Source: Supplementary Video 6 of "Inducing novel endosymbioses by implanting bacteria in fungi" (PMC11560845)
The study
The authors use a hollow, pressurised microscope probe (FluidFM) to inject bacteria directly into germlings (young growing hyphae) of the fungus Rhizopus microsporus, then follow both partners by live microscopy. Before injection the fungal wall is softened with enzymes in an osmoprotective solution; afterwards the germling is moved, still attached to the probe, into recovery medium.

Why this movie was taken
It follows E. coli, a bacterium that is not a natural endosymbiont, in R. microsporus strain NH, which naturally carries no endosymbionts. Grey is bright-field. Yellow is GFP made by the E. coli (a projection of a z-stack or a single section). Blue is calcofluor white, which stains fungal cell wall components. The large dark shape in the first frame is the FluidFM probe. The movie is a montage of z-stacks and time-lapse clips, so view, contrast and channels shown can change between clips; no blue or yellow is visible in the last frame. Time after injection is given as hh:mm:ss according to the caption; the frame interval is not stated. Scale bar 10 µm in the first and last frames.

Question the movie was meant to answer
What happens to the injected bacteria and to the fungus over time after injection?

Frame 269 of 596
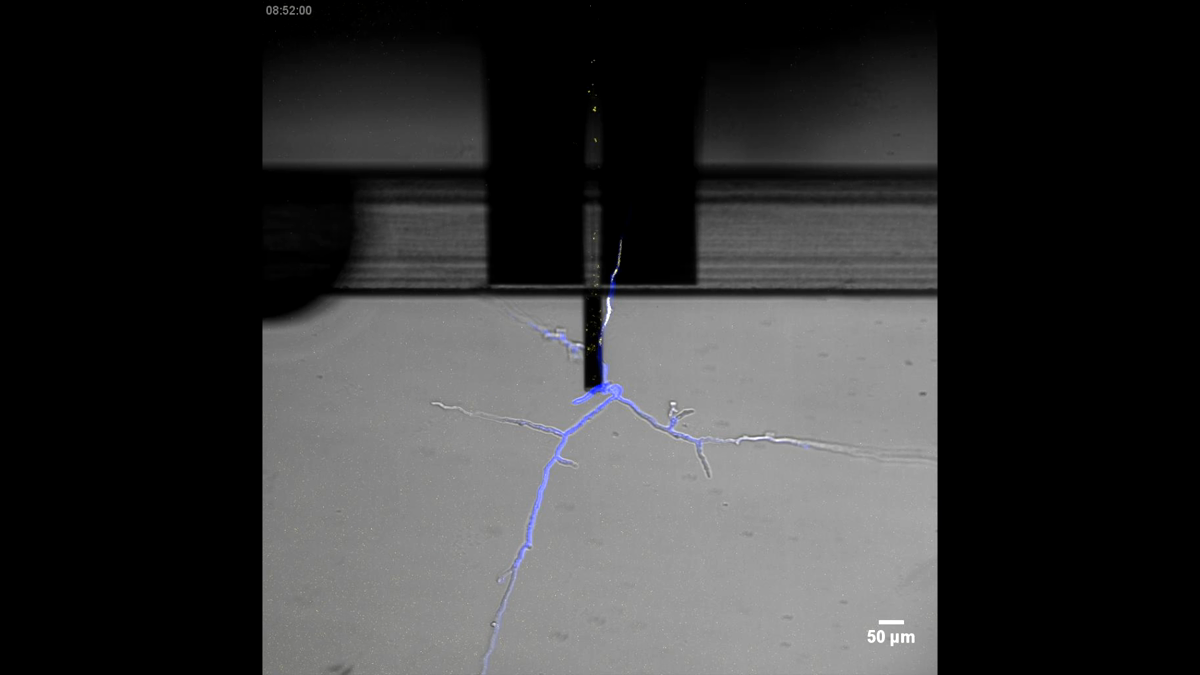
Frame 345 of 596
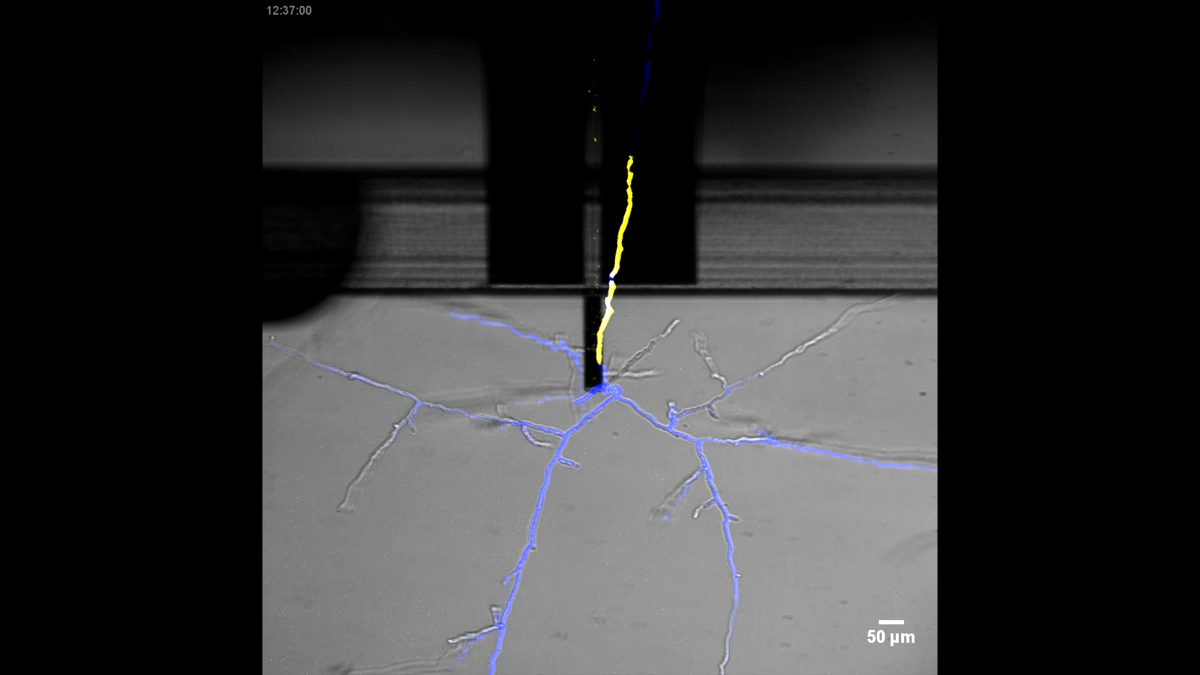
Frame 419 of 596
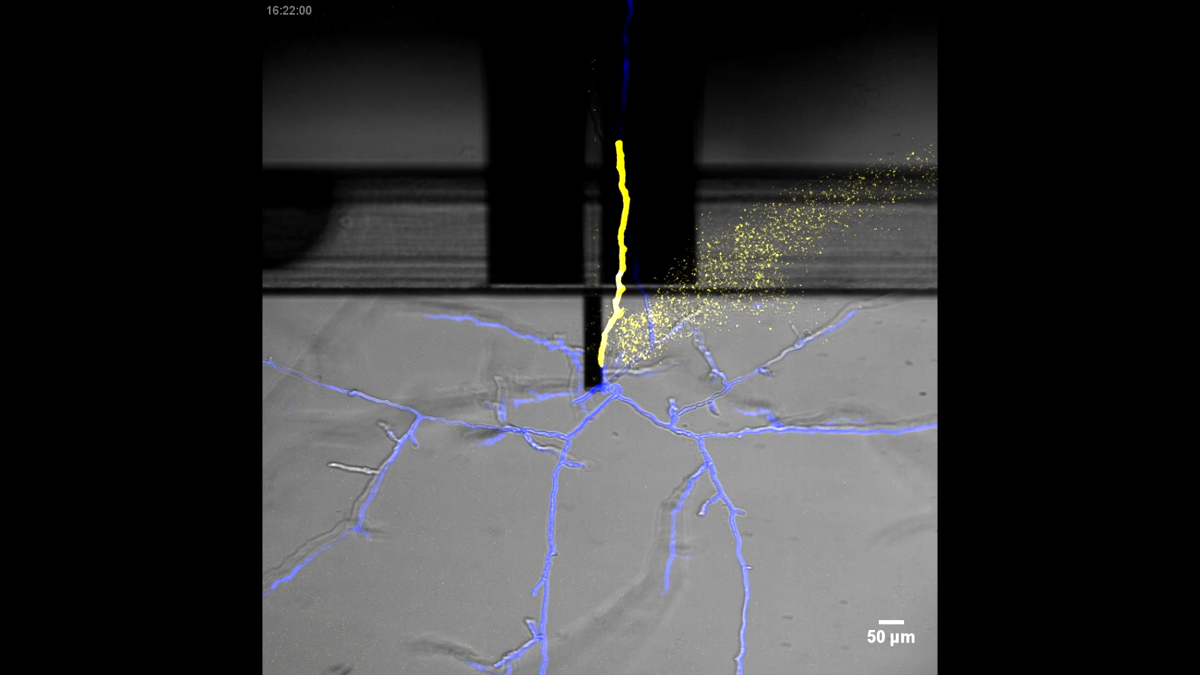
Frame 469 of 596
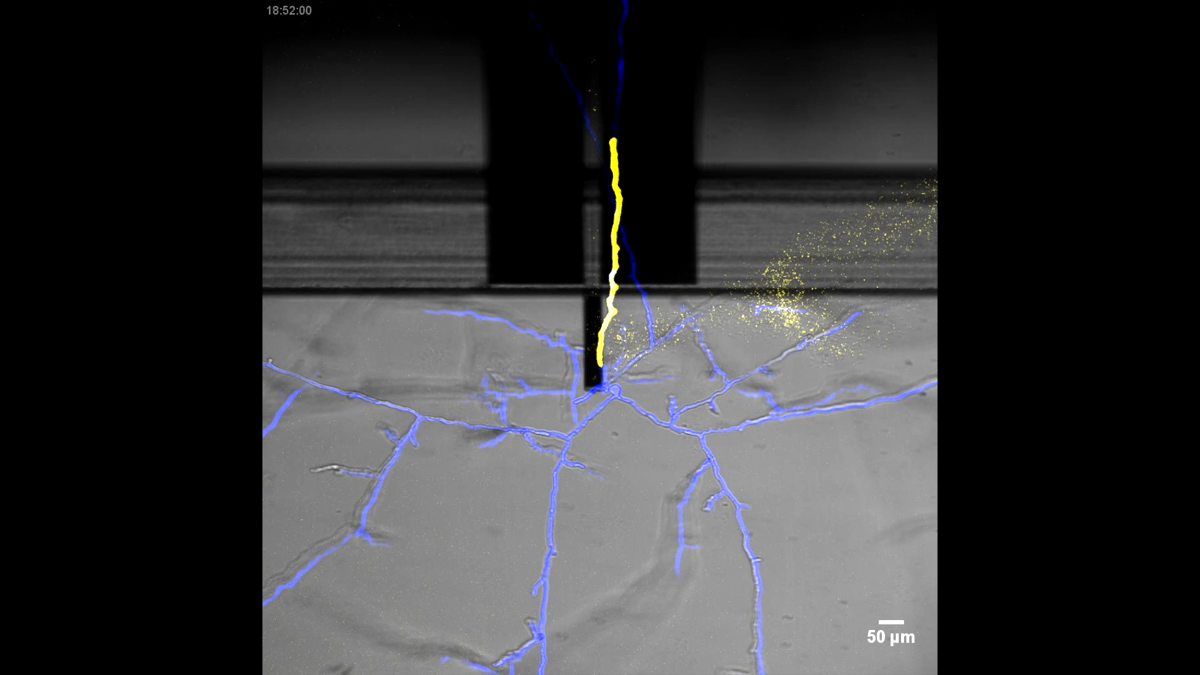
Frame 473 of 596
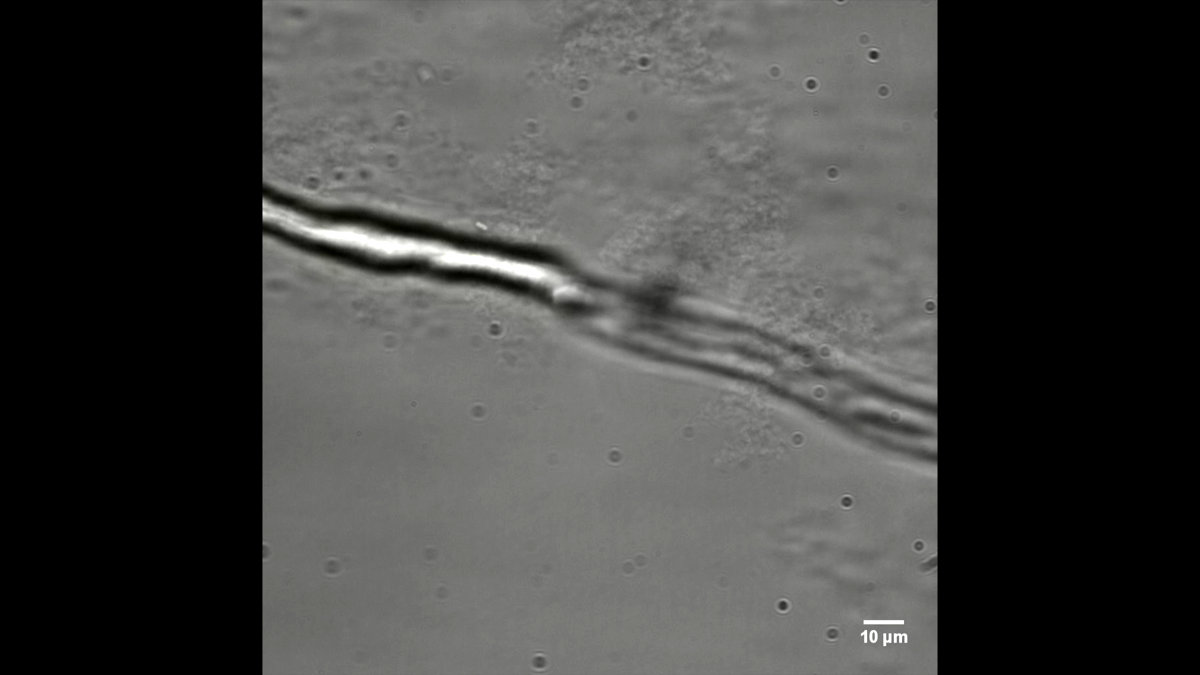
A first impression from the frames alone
The packed hypha swings sideways by tens of micrometres around the time of release, and bacteria appear on the convex side of its bend. Between 13:52 and 14:52 the distal part of the column tilts away from the side where the free bacteria appear, pivoting near the bulge. By 15:37 to 16:22 it has swung most of the way back. A closed tube filling with dividing cells could buckle and then relax after venting, and wall stress could concentrate at a bend or bulge. This would link bacterial growth, shape change and rupture mechanically. A medium current or movement of the distal hypha could also swing it, and the sampled frames do not show whether bending came before or after release.

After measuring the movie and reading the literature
Packed hypha swings before bursting; cause unproven
In one event, a fungal thread packed with E. coli pivots about 17 degrees sideways in the hour before bacteria spill out beside a bulge, but the thread turns rigidly and threads in two other movies swing as well, one without any packed bacteria, so the swing is not good evidence of bacterial pressure.

Three limits come first. There is one release event in this movie. The neighbour test came out mixed. Wall stress, turgor and flow were not measured, so cause is untested.

The swing itself is real. Images are 15 minutes apart, and probe, chip and dust stay still. The packed hypha moved left by about 80 um at row 150, and its bacterium-free outer part by about 150 um, between 13:52 and 14:52; it was 80% back at 16:22. The first reader could not tell which came first. Now we can: 85% of the swing is done by 14:37, with no free bacteria detectable, and a patch sits on the convex side at 14:52.

The shape argues against buckling of the column. The packed part turned 16-17 degrees and the bacterium-free part beyond it 15.7, while the base kept its angle. It swung as a rigid arm on a hinge near the bulge, which is also near where it leaves the probe edge.

Neighbours do not settle the driver. While the infected hypha moved 35.1 px, four of six uninfected arms moved no more than 3 px, or back; the fifth matched its own slow drift at 8.4 px, and SE (3.0 px) was drifting too. After 14:37, two of six (south and west) swung clearly in the same rotational sense and later partly returned. Their apparent lag is not significant (p 0.08 and 0.21). So one shared current is not supported, though bacteria-free hyphae plainly can swing and return.

Other movies weaken the link to packing. In Video 5 one packed strand turned about 25 degrees in 30 minutes with no free bacteria visible beside it then; specks of unknown source appear at the field edge by 13:33, and a patch near another strand at 15:33. In Video 1, sparsely colonised hyphae swung without any packed column. Swings were seen in two of three movies opened, and tied to release in none.

My preferred account, at about 60%, is passive movement of a long free-hanging hypha. The Methods and Fig. 1 fit this: the germling hangs from the probe in liquid.

What remains is the bulge. Its displayed width rose from 6.0 to 11.2 px before swing and release, against about 2 px nearby, though GFP saturation may contribute. A swollen, weakened wall could be hinge and later leak.

The source reports bursting; no passage found describes the swing. Passive bending of anchored hyphae in flow is known. The observation stands; buckle-and-vent is not supported.

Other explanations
1) Growth-driven buckling, relaxing on venting (first reader): about 8%. For: bend precedes release, return begins one image after it. Neighbours are nearly still in the main swing. Against: no bend within the column above the hinge; return is stepwise, with a pause at 15:22-15:52 and a second step at 16:07-16:22; two bacteria-free arms swing and return too.
2) One-sided wall swelling or weakening makes the hinge and then the leak: about 17%. For: bulge grows before swing and release, on the side of the leak; neighbours nearly still at that time. Against: saturated GFP, one event, hinge also coincides with the probe edge.
3) An external swing set the moment an already weak bulge opened: not exclusive of the best explanation, about 20%. First free bacteria appear within one image interval of the peak; n = 1. Against: Video 5.
4) Jet recoil from release: about 2%, as 85% of the motion comes before visible release; a leak too dim to see is not excluded.
5) Active growth bending of the hypha (tropism): about 5%; mature hypha turns as a rigid arm.
6) Drift or splice artefact: under 1%.

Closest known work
PMC11560845 (opened): same bursting and septa; swing, its order and its geometry not described. PMC11563782 (opened, passages): nearest for the motion; anchored Aspergillus niger hyphae bend as cantilevers under imposed flow. Differs: known flow, no bacteria, no release. PMC8092280 and PMC8262946 (abstracts only): hyphae in channels narrower than themselves, with tip rupture; no bacteria. PMC7878475 (abstract only): active bending and helical growth of Phycomyces sporangiophores. PMC4166002 (abstract only): bacterial entry into Rhizopus. Left as new: only the order swelling, swing, release in one hypha.

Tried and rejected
Drift and splices. Release before swing, to 15-min resolution. A single simultaneous current: not supported. Infected hypha leading the south and west arms: dropped, p 0.08 and 0.21; the p values printed in a check are invalid because one step was missing. My earlier claim that the Video 5 strand stayed closed for 4.5 h: narrowed, since specks appear at the upper edge by 13:33 and the strand is partly hidden. The small-object counter in a check missed the visible 15:33 patch, so its zeros are not used; Video 5 release times are by eye. Video 1 column tracking fails in some images; direction confirmed by eye. Post-release widths and base angles are contaminated by free bacteria; distal angles after 17:22 mix in a second hypha.

